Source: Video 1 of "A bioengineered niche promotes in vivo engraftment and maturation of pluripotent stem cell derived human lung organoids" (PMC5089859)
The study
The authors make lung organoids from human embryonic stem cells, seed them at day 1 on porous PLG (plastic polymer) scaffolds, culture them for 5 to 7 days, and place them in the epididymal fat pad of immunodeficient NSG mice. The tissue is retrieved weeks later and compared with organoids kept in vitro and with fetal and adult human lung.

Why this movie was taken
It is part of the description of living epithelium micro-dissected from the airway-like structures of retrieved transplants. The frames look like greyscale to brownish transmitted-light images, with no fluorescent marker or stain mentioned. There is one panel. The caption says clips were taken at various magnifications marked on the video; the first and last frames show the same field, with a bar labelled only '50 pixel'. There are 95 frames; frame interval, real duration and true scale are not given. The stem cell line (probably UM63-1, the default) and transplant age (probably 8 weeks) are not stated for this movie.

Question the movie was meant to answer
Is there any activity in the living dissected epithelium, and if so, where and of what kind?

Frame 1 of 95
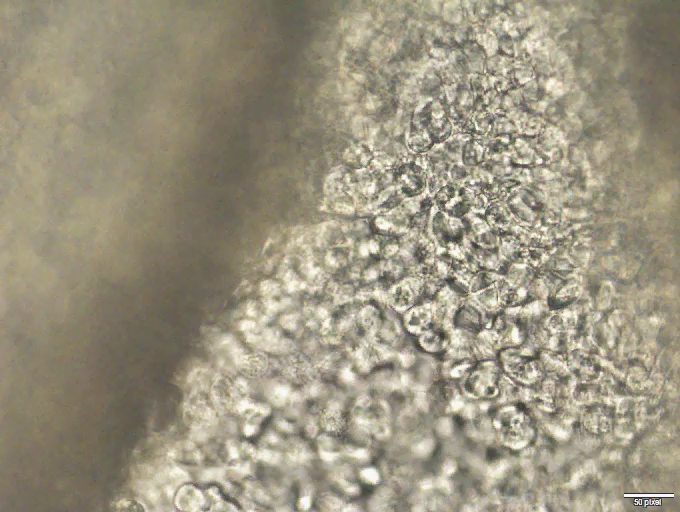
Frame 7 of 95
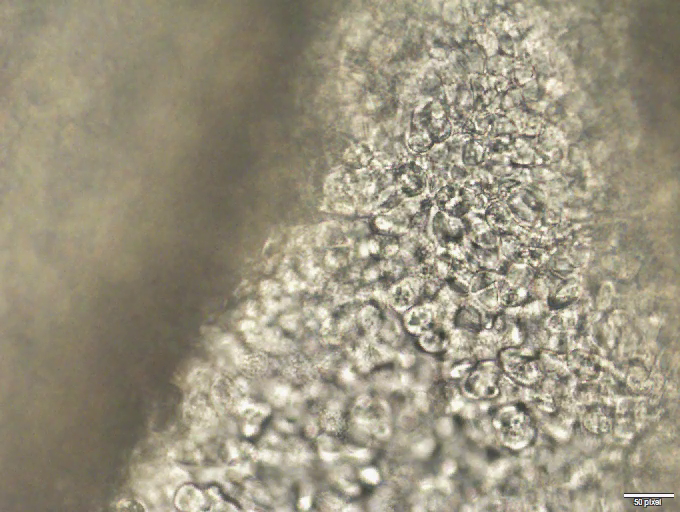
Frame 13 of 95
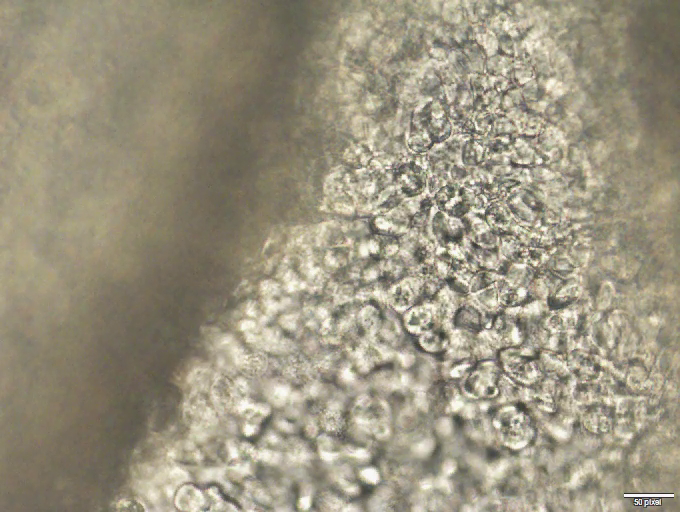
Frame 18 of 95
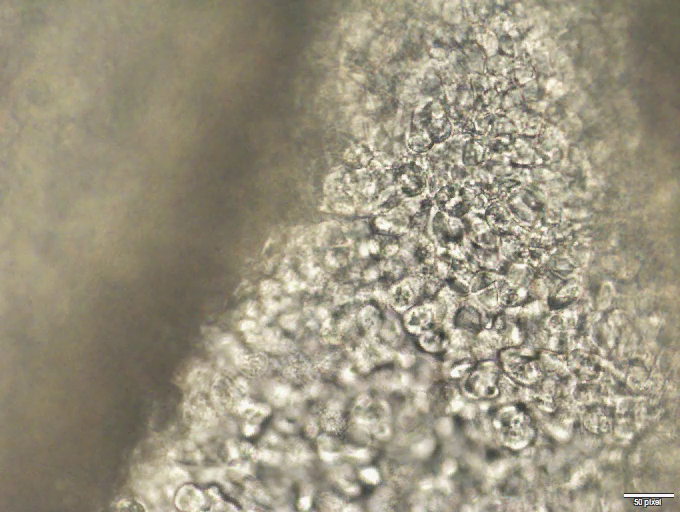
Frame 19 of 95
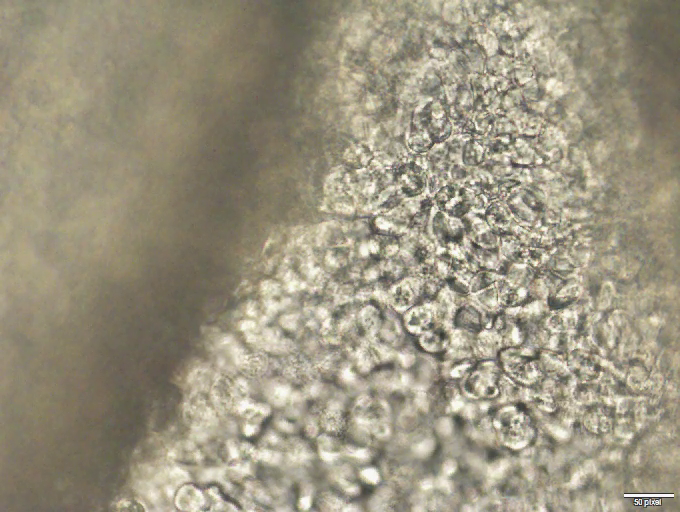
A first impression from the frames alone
Rapid, anchored, rhythmic motion in scattered cells suggests working multiciliated cells in a mosaic epithelium. The notes' measurements show strong patches changing six to eight times as much as equally sharp quiet cells. They stay in place and lose no strength, while the cell outlines and neighbours shown in the contact sheets hold still. Established knowledge: airway beating needs docked basal bodies, assembled axonemes and ATP-fuelled dynein. Inference: stem-cell-derived tissue has reached functional ciliation. The patchiness could reflect a true mixture of ciliated and other cells, or it could come from focus and viewing angle. No marker identifies cilia, and single cilia are not resolved.

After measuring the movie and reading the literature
Patches of lung tissue beat at different rates
In one fragment of human lung tissue grown in a mouse, small fixed patches flicker rhythmically as beating cilia would, which the paper already reports; the pixels add that the patches do not all share one rate.

What cannot be settled comes first. No dynein block, cilia stain, frame rate or second fragment exists for this movie, so the cause is inferred and everything below concerns one field. The only other movie is a rendering of stained tissue.

The motion is real. The tissue drifts at most 0.15 px under steady light, and activity maps from three thirds of the movie correlate at 0.986-0.989. Thirteen strong patches have SD 7.5-11.7 against 2.1-2.6 in equally sharp quiet tissue, a ratio of about 3-4.7 rather than the reader's 6-8. There are 27 rhythmic patches and none in any of 12 time-shuffled copies. 'About a dozen' is a threshold count: beating area runs from 3.9% to 11.4% of textured tissue as the threshold changes.

It is also rhythmic. I chose blocks with a spectral line from the first half of the movie and tested them in the second: 68 of 72 kept their rate, against about 20% by chance. Rates differ across the fragment (625 of 764 distant block pairs), which rules out flicker or vibration as a shared cause. Two results cut against my first reading that each patch has its own rhythm: blocks within 24 px mostly agree (53 of 80), and neighbouring domains are closer in rate than chance (p 0.0012). They may share a cell, or be coupled. Four of 72 blocks changed rate. A phase-locking test was underpowered.

Beating cilia fit best: fixed, sustained, narrow-band motion with fine changing striations, in an epithelium whose sister sections carry acetylated-tubulin brushes. The mosaic reading is untested. The paper says most lumen-facing cells are ciliated, although secretory cells are present; quiet areas may be side faces, damaged cells or out of focus.

The central claim is the paper's own, made from this video: 'abundant beating multiciliated cells suggesting that these cells are functional'. All figures, supplements and source data were opened; none plots beating. The nearest other paper opened, PMC4720023, reports beating with incomplete synchrony in stem-cell-derived airway cells in vitro; PMC10394421 maps rates and coverage in iPSC cultures. What remains is a local rate map for one transplant fragment. Rates cannot be given in Hz, since lines reach Nyquist and slow filming misleads (PMC9178357). Fast filming with and without dynein block, then staining the same field, would settle the rest.

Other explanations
(1) Noise, compression or lamp flicker (under 1%): 0 patches in each of 12 shuffles, blank area silent, and a shared cause would give a shared rate. (2) Drift or vibration on sharp edges (under 1%): drift at most 0.15 px; rhythmic fraction is 7-16% at every sharpness level. (3) Brownian granules or debris (about 2%): would give no stable line; though patches near (305,449) and (405,565) also have a broad floor. (4) Swimming micro-organisms (under 1%): the map is fixed. (5) Patchiness mainly from focus, viewing face or dissection damage (about 55%): some rhythmic patches lie in blur and sharpness explains little, which weakens focus only; face and damage cannot be tested. (6) Mouse ciliated cells (about 1%): epithelium of sister transplants carries human markers, and a fat pad has no airway epithelium (established knowledge); not tested here. (7) Aliasing: probably distorts the rates and their spread, since lines reach 0.5 cycles/frame, but cannot turn one shared rate into many in a shared recording (inference).

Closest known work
PMC5089859 (opened; source): same movie and same claim of beating multiciliated cells; no rate or map. Nearest other paper, PMC4720023 (opened in passages): human stem-cell-derived multiciliated airway cells in vitro beat at about 8-10 Hz in ALI, with incomplete synchrony stated; differs in being in vitro, without a map of local rates in the passages read. PMC10394421 (opened in passages): per-pixel frequency and coverage maps of primary and iPSC-derived airway cultures, with low coverage, single patches and frequency spread; the same kind of analysis on other tissue. PMC9178357 (opened in passages): low frame rates mislead in cilia work. PMC10252476 (title and abstract only): patient hiPSC airway epithelium with beat analysis. Left as new: only the numbers for one transplanted fragment, namely stable local rates that differ across it.

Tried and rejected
Claim that every patch has its own rhythm: dropped, because close blocks share rates and cells were not segmented. Stability test on 66 frequency domains (62 of 66 stable, ICC 0.99): set aside as partly circular, since domains were defined from the same frames and split by frequency; replaced by selection on half one and test on half two. Phase locking between 13 patches: median canonical correlation 0.14, two pairs 0.83-0.85, but the shifted null reached 0.64 at its 95th percentile and 0.78 at its 99th, so it is underpowered either way. Travelling waves: phase gradients of mixed sign, no null, no claim. Conversion to Hz: frame interval unknown and rates reach Nyquist. Beating area as ciliated-cell fraction: rejected, face and focus unknown, and area depends on threshold. My earlier null maximum of 6.8 was too low; 12 shuffles reached 10.8 in single pixels.

